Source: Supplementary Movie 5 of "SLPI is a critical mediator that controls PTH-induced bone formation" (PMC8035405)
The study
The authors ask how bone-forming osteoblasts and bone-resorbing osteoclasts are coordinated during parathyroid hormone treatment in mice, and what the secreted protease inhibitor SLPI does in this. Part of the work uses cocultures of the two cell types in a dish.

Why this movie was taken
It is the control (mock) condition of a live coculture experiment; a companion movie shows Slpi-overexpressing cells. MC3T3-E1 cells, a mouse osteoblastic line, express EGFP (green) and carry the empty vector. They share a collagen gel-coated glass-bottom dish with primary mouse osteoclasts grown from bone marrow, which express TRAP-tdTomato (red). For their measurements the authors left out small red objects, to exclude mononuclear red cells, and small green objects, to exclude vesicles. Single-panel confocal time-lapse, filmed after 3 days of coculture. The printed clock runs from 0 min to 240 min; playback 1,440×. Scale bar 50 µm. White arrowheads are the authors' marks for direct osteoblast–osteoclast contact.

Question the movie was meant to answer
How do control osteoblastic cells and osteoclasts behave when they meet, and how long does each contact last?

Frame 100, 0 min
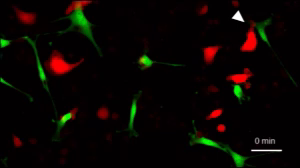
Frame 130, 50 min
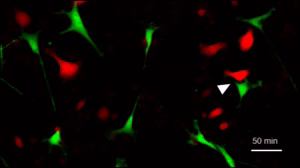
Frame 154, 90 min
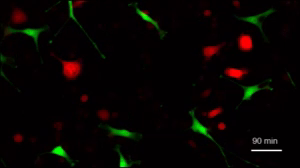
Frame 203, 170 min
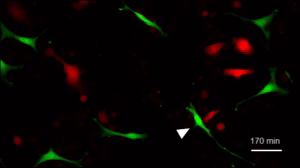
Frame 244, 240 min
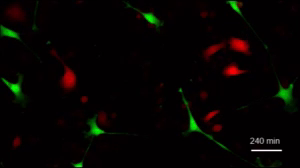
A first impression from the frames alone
A small TRAP-positive object stays with a migrating osteoblastic cell for the whole recording. Frames show TRAP signal on or beside this cell at 0 min and still beside it at 230-240 min, after the cell has elongated, turned and travelled. Marked contacts with larger osteoclasts in the same field end within about 70 min. If it is one object throughout, the most durable association here is with a small, probably mononuclear cell, a class the authors excluded by size. Inference: precursors may ride on osteoblastic cells, which would suit the known membrane-bound RANKL supply from osteoblast-lineage cells. It could also be an internalised TRAP-positive fragment.

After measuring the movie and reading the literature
Small osteoclast-lineage bodies travel with some bone-forming cells
In two filmed control fields, 9 of 16 tracked bone-forming cells kept a small, probably single-nucleus, osteoclast-lineage body at their edge for about an hour or more, and 5 of those 9 moved at least 25 µm meanwhile, although the authors' size filter left such small cells out of the contact measurement.

What cannot be said comes first. One object staying 240 min is not shown, and no test here addresses cell viability, nuclear number, adhesion molecules or RANKL.

What is seen: in the first control field a rounded osteoblastic cell elongates and travels about 75 µm with two clear red bodies and a fainter third. Red peaks lie at its edge at all 25 time points after removal of green bleed. The bodies are 8-11 µm wide, cell-sized, and the sites they enter were dark beforehand. They crowd at 40-70 min, where identities are inferred; one is unambiguous from 70 to 240 min. Automatic linking switches bodies there and, once split, finds no travelling rider in this field.

Does it generalise? Only partly. Of tracked osteoblastic cells, 9 of 16 in the control fields and 8 of 16 in the Slpi fields had a small body touching for six or more consecutive points; in 5 and 4 of those the cell moved 25 µm or more. Travelling bodies exceed displaced-mask expectation in two of four fields (4 against 0.06, and 9 against 0.92), and not in the other two. Edge enrichment is significant in three of four fields but falls to p=0.06 in the first when the central cell is removed. Touching bodies follow local green motion partly (0.33, against 0.12 nearby), yet in the second control field nearby bodies follow almost as well (0.35 against 0.39), so pulling of the gel may contribute there.

The reader also suggested that the small contacts outlast the large. Measured by one method in the control fields, they do in all six settings (medians 45-80 against 20-30 min), but below p=0.05 in only three. In the Slpi fields the order reverses in all six, and pooled there is no difference. With two author-chosen fields each, this is a lead.

Best explanation: loose adhesion of probably mononuclear osteoclast-lineage cells to some osteoblastic cells. Dragged dead cells remain the main rival.

The paper filtered out red objects below 1000 µm2 and neither describes nor plots this riding. It does plot control contacts up to about 240 min, so long contact alone is not new. The arrowed osteoclasts in the first field look smaller than that cut-off in this compressed copy.

The nearest opened paper shows firm adhesion of leukocytes, and attachment of TRACP-positive mononuclear cells, to fibroblasts. What remains is the co-travel, seen live. Nuclear and viability dyes with LFA-1/ICAM-1 or RANKL blockade would decide it.

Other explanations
(1) Dead, rounded cells or apoptotic bodies stuck to or dragged by the osteoblast, about 22%. For: round, dim, free ones hardly move in M1 (1.6 µm per 10 min). Against: cell-sized, last hours. Not excluded without a viability dye. (2) Internalised red fragments, about 5%. For: brightest body lies over green at 0-30 min. Against: red peaks later lie outside the green contour. Single plane, so not excluded. (3) Serial replacement by static bodies, about 5%. Against: background before arrival and after departure. Swaps among riders possible. (4) Gel pulled by osteoblasts, about 6%. For: M2 near-body slope 0.35. Against: M1 near slope -0.01; about 75 µm of travel. (5) Bleed-through or chroma blocking, about 2%. Against: bleed 6-9%; red peaks where green is 0-5. Green checkerboard in raw red is a compression artefact.

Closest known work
Nearest opened: PMC6094995: TRACP+ mononuclear cells interact with, and leukocytes adhere firmly to, gingival fibroblasts; LFA-1/ICAM-1 blocking reduces osteoclast formation in the authors' earlier work. Same: stable adhesion of precursors to mesenchymal cells. What is left as new: time-lapse co-travel with moving osteoblastic cells. PMC5775424 (opened): mature osteoblast-osteoclast contacts in vivo, same group; small precursors not measured. PMC5482063 (opened): osteoclasts repel MC3T3-E1; multinucleated cells, no riding in passages read. PMC7504075 (opened): RANKL surface display on osteoblasts; no live carriage in passages read. PMC7938889 (abstract only): osteomorphs, another possible identity. Ten searches, titles and abstracts only, so absence is weak evidence.

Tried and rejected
One object throughout: not supported (two clear bodies and a third; track switch). M1 travelling-rider count of 1: withdrawn after splitting, now 0. Enrichment as a property of all cells in M1: weakened to p=0.06 without the central cell. Pooled small-versus-large duration: null (p=0.54). 'Small bodies are always the most durable': contradicted by the Slpi fields. Displaced masks give long small contacts too (mock >=90 min 10 seen, 1.4 expected; Slpi 14 seen, 7.4 expected). Co-movement in S1 null (5 moving pairs). Static replacement and bleed-through disfavoured. Not runnable: viability, nuclei, z-depth, RANKL or adhesion blockade. Fields were chosen by the authors and contacts within a field are not independent, so p values are descriptive.

